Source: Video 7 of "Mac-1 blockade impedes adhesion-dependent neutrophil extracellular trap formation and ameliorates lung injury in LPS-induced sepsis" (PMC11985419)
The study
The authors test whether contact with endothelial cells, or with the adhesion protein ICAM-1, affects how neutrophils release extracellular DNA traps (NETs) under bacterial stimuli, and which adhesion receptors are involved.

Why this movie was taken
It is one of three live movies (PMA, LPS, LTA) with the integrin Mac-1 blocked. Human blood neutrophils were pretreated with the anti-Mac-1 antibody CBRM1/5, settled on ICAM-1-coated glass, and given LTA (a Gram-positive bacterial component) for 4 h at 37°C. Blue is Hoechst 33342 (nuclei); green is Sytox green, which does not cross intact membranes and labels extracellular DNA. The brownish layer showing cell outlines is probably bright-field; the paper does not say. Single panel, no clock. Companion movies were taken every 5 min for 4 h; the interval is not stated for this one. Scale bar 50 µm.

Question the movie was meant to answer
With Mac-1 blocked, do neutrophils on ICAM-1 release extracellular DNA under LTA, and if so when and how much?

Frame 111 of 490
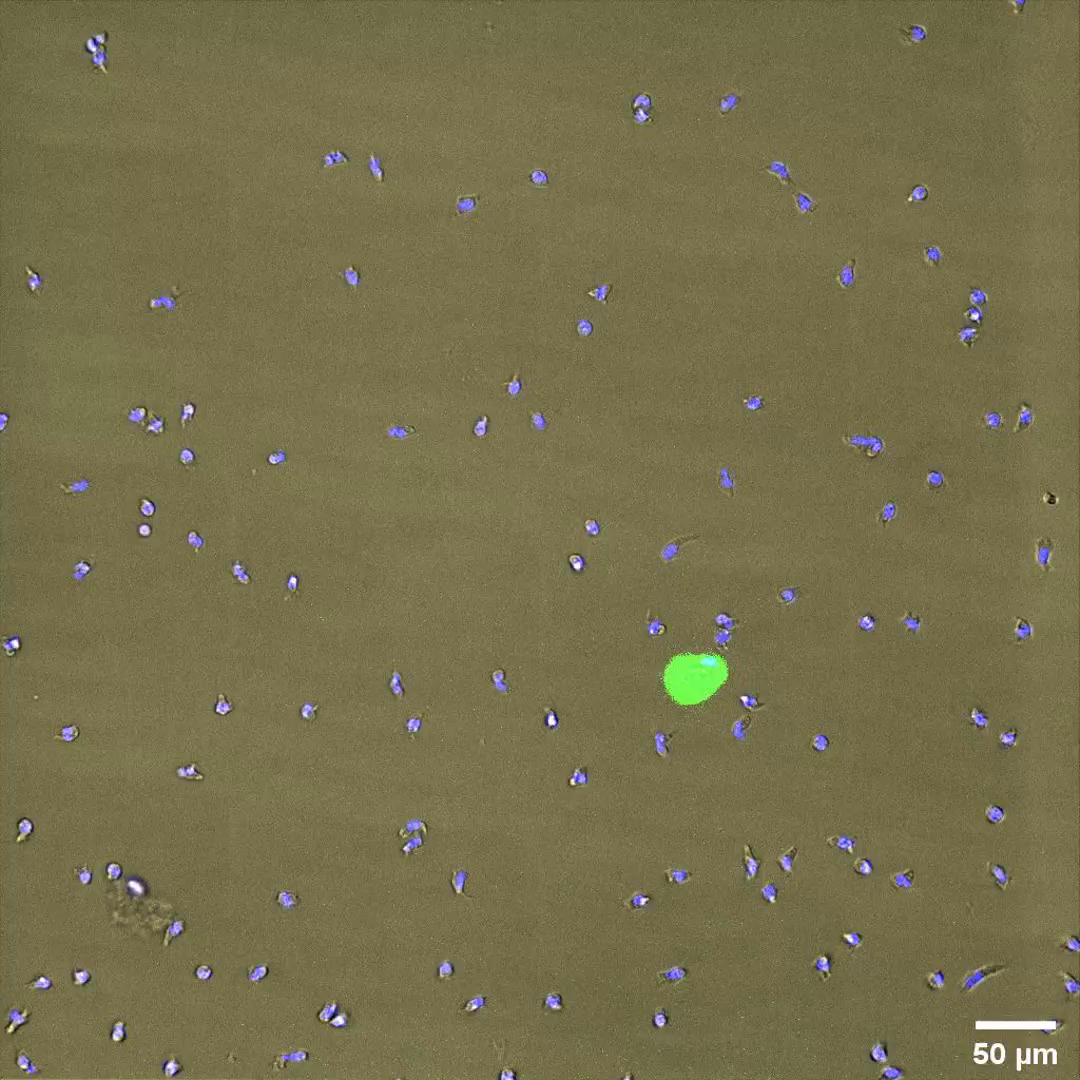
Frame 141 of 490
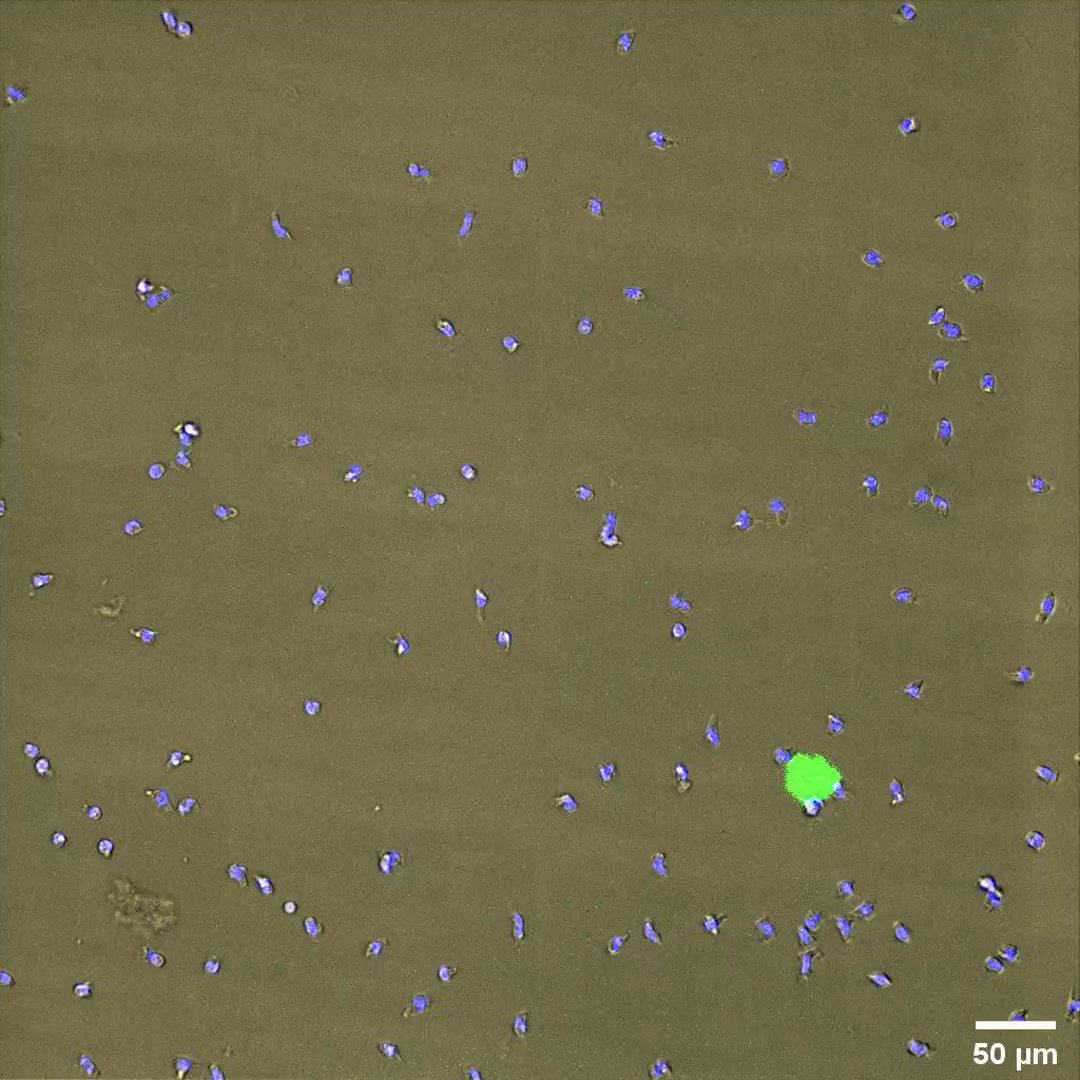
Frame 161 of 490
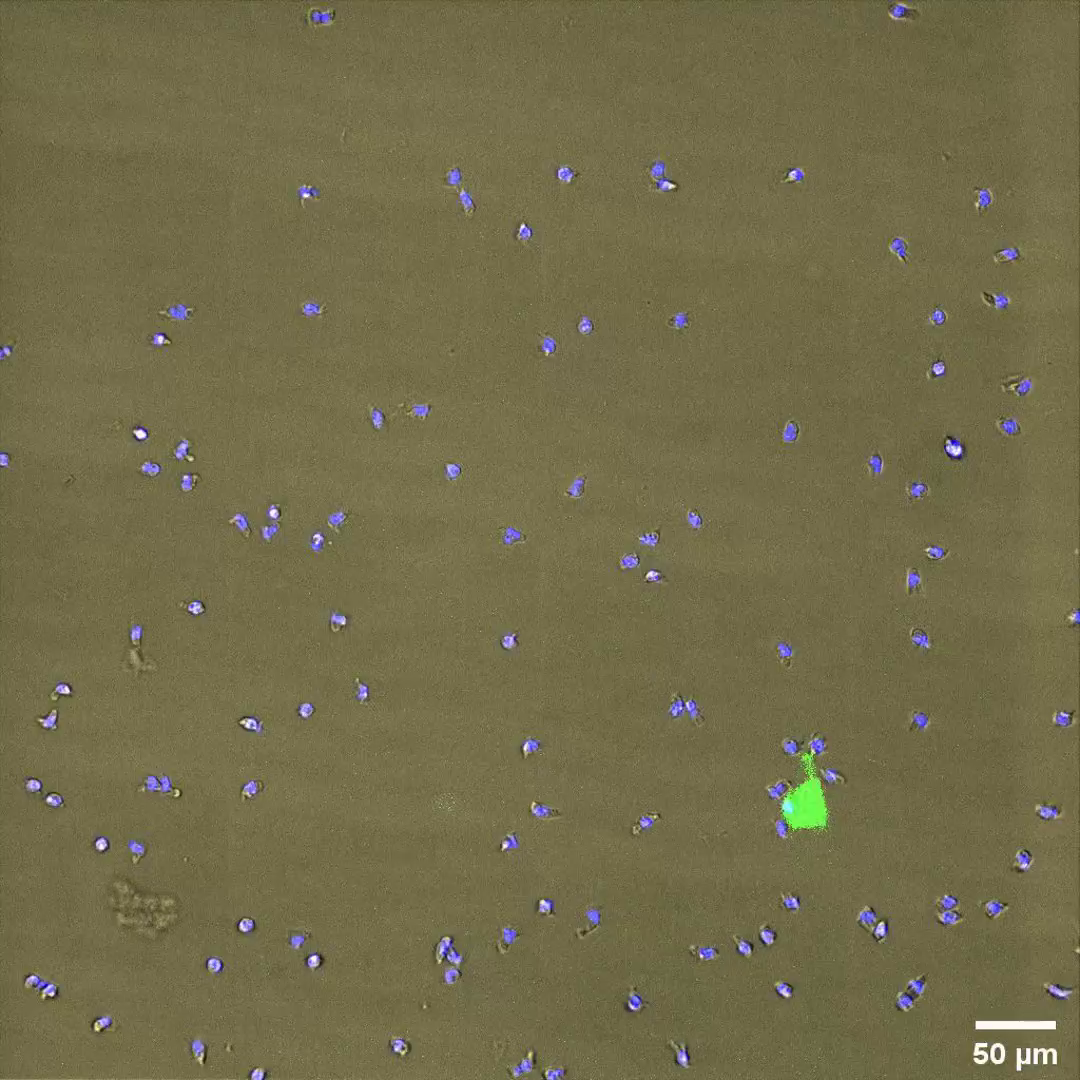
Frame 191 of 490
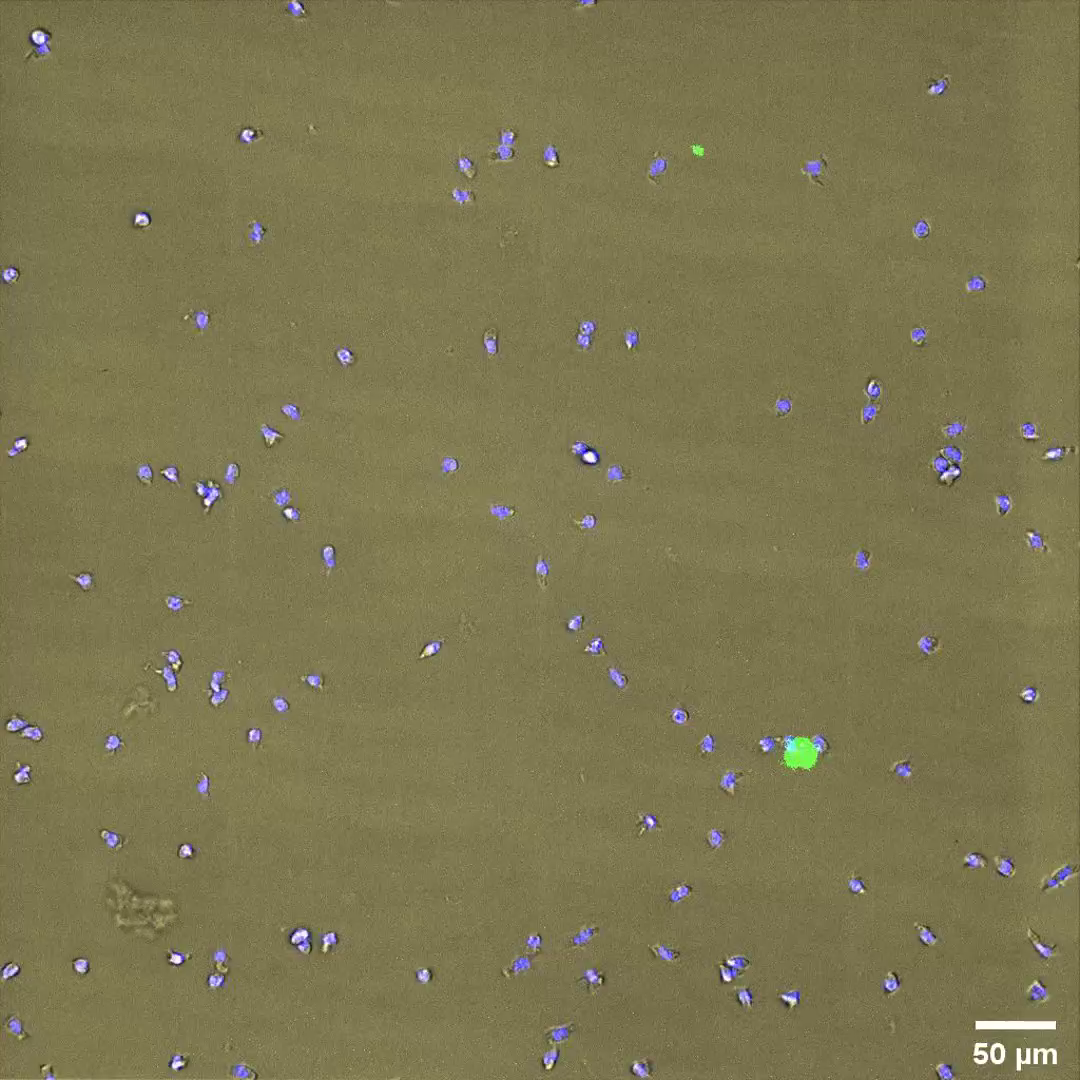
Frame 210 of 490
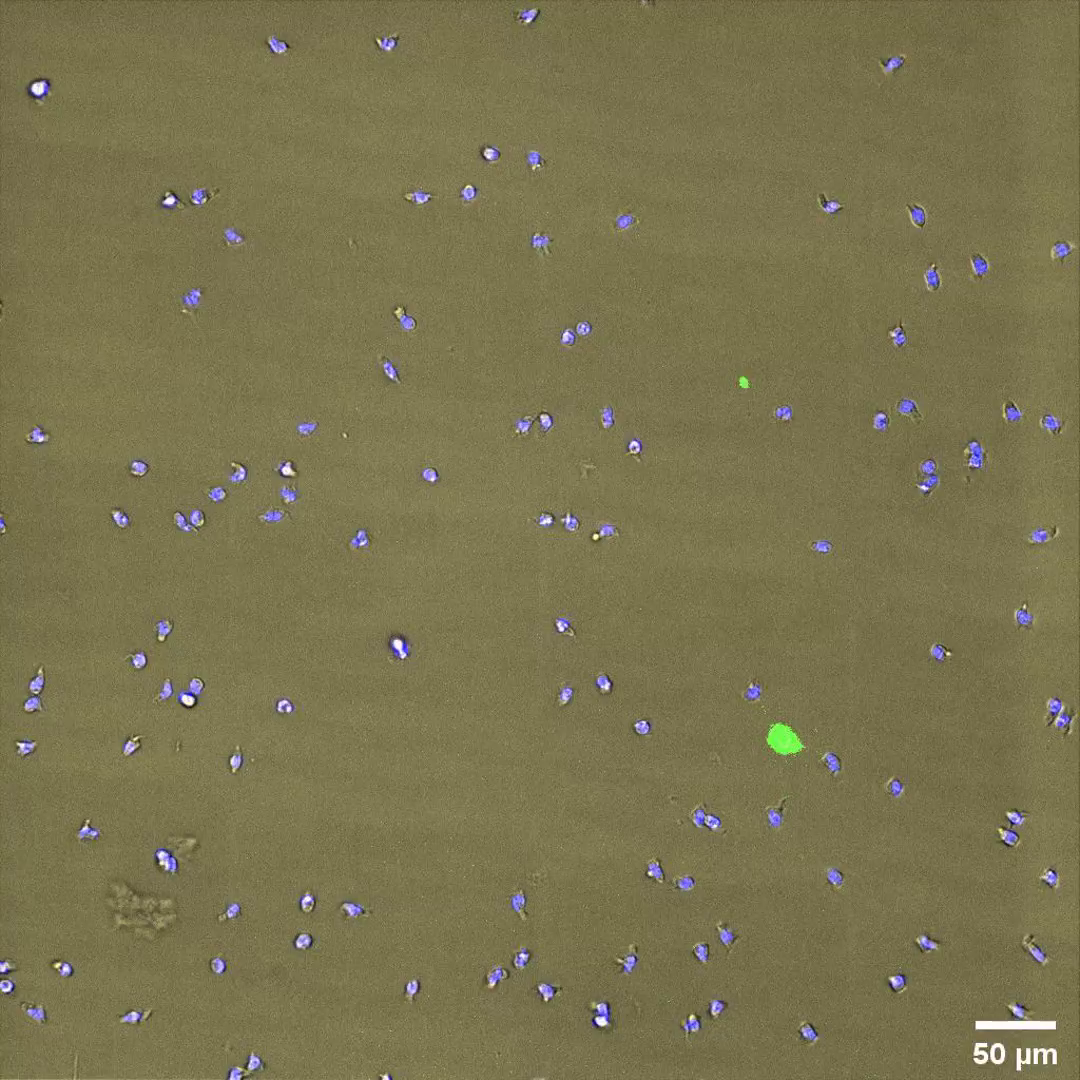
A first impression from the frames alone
Crawling neutrophils with Mac-1 blocked appear to tow a mass of extracellular DNA. Seen: the Sytox-positive body travels roughly 200 µm net. From about frame 252 a neutrophil nucleus usually abuts it on the side it moves toward (252, 281, 308-322, 364-378, 401-434, 462-490), and its course bends when the contact changes place. The earlier measurement was 26 of 30 contact steps toward the touching side. Strands and tips point at cells (154-168). The rough patch stays put or moves another way, which argues against whole-field drift. Inference: sticky chromatin adheres to the cell body or rear and is pulled by traction, probably LFA-1 based, so activated Mac-1 is not needed to grip it. Drift remains possible in steps without contact (201-240).

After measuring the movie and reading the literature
Crawling neutrophils haul loose clumps of DNA-stained debris
In three clear cases, a loose clump of DNA-stained debris touched by crawling white blood cells moved off towards them, in wells given an antibody against Mac-1, the adhesion protein that neutrophils in injured mouse organs were reported to need for hauling tissue matrix.

A large Sytox-positive body crosses the lower right of this movie, and the first reader proposed that neutrophils tow it. The observation holds. The interpretation holds for the second half of the movie only, and the tests that would prove cell-first motion (fine sampling, fixed cells, LFA-1 blockade) cannot be run on these files.

The file has 49 real images, each held for ten frames, five minutes apart by the methods. The body appears near the top at frame 91 and is about 380 µm away five minutes later, so it is floating debris that lands. Its early course is probably drift: contact does not predict direction (6 of 9, p=0.11), and at 201-241 it moves 7-18 µm per step with no cell touching, as fast as later.

From 251 the picture changes. A nucleus lies at the rim in 24 of 24 images, where random placement predicts about four, and the body moves toward the touching cell in 21 of 23 steps (mean cosine 0.71; shuffled 0.19). The bias survives drift removal (20 of 23). These steps come from one body, and persistence contributes: the best circular shift gives 0.64.

The LPS movie with the same Mac-1 antibody supplies a before and after. One body stays within 0.8 µm per step for 55 minutes; a ruffled neutrophil reaches it, and it then moves 10-35 µm per step, six of six toward contact. A second rests beside a round immobile cell and travels when motile cells gather (11 of 13). Both were chosen because they moved. Hauling is rare: 4 of 77 bodies in the sister movies move over 20 µm, with 0 of 16 in the unblocked LTA movie and 0 of 41 in PMA plus antibody. Evidence without the antibody (LPS, Video 3) is only suggestive.

The best reading is ordinary mechanics: weakly anchored debris sticks to a crawling cell and is dragged. The gripping molecules, traction through LFA-1, and whether the cargo is a NET or a dead-cell remnant are untested, and the antibody block was not verified over four hours.

Figures 2 and 3 and the text passages and supplement text I read report endpoint NET amounts, not movement. The nearest paper opened shows mouse neutrophils hauling tissue matrix, which requires Mac-1; amoebae dragging beads is also published. What is left as new is the cargo, and hauling by cells given a Mac-1 antibody. My keyword searches do not exclude an earlier report.

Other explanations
1) Medium flow or sedimentation. FOR: floats in at about 380 µm per 5 min; 7-18 µm steps without contact at 201-241, as large as later contact steps; free specks cross the field. AGAINST for late frames: all four quadrants, the effect survives drift removal, Video 6 bodies are immobile until motile cells touch. Likely dominant before about 131 and at 201-241 (70%); about 10% for the late phase.
2) Neutrophils are drawn to a body that moves by itself. FOR: contact is six-fold above chance; cell-first order is not resolved at 5 min. AGAINST: contact at the START of a step predicts direction; Video 6 bodies rest before contact. About 5%.
3) Pushing or jostling. FOR: several cells at once (Video 6, 361-481); two late steps here go away from contact. AGAINST: pushing predicts motion away from the toucher; 21 of 23 go toward it. As main cause about 5%.
4) The cargo is a dead-cell remnant and not a NET. Sytox cannot separate them. Rounded movers in Videos 3 and 6 look like dead cells; the frayed body with strands in Video 7 looks more like loose chromatin. Open, about 50:50; it does not change the hauling.
5) Stage shift or video artefact. Stationary Sytox bodies in Videos 1, 4, 5 and 6 move about 0.2-0.4 µm per step. No reliable fixed marker was measured within Video 7 itself. About 1%.

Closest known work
Nearest: PMC8986538 (opened at keyword passages; Nat Immunol 2022): neutrophils in injured mouse organs carry existing matrix fragments into wounds, outside the cytoplasm; blocking alphaMbeta2 (Mac-1) stops transport but not neutrophil arrival. Same: neutrophils hauling extracellular material. Differs: matrix not DNA, mouse tissue, Mac-1 dependent.
PMC6364505 (opened at keyword passages; Adv Sci 2018): Dictyostelium drag microbeads that rest until touched, by unspecific adhesion. Same: mechanics and before/after behaviour. Differs: organism and cargo.
PMC8298094 (opened at keyword passages; eLife 2021): zebrafish pioneer neutrophils release chromatin; no hauling in the passages returned.
PMC5604741 (opened at keyword passages): NET strands around alum; no transport by cells in the passages returned.
Abstract only: PMC4389265, NETs anchored to vessel wall; PMC10980821, NETosis spreading to neighbours.
Left as new: the cargo (Sytox-positive DNA or dead-cell remnant, human neutrophils on ICAM-1) and hauling in wells given a Mac-1 antibody. Keyword searches (22, 23, 25-28, 34, 35, 39) returned no report of neutrophils towing NETs; they cannot exclude one.

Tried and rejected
Whole-field drift from the rough patch: unstable, because cells cross the patch and shifts hit the search limits; not used. Early leg as towing: 6 of 9, p=0.11, floating body; not supported. Video 3 bodies (537,503), 25 of 41, p=0.055, and (627,995), 9 of 19, p=0.19, fail; (484,240), 21 of 29, p=0.014, and (878,443), 17 of 29, p=0.012, do not survive correction for six bodies; several Video 3 moves of 2-13 µm had no contact. Blocked versus unblocked: not tested, one movie per condition with different densities; the matched unblocked LTA movie (Video 4) shows 0 of 16 hauled. Tracks needed six images, so the brief second body in Video 7 (351-371) was not tested. Area loss as stripping by neutrophils: landing, focus, bleaching and DNA breakdown not separated.

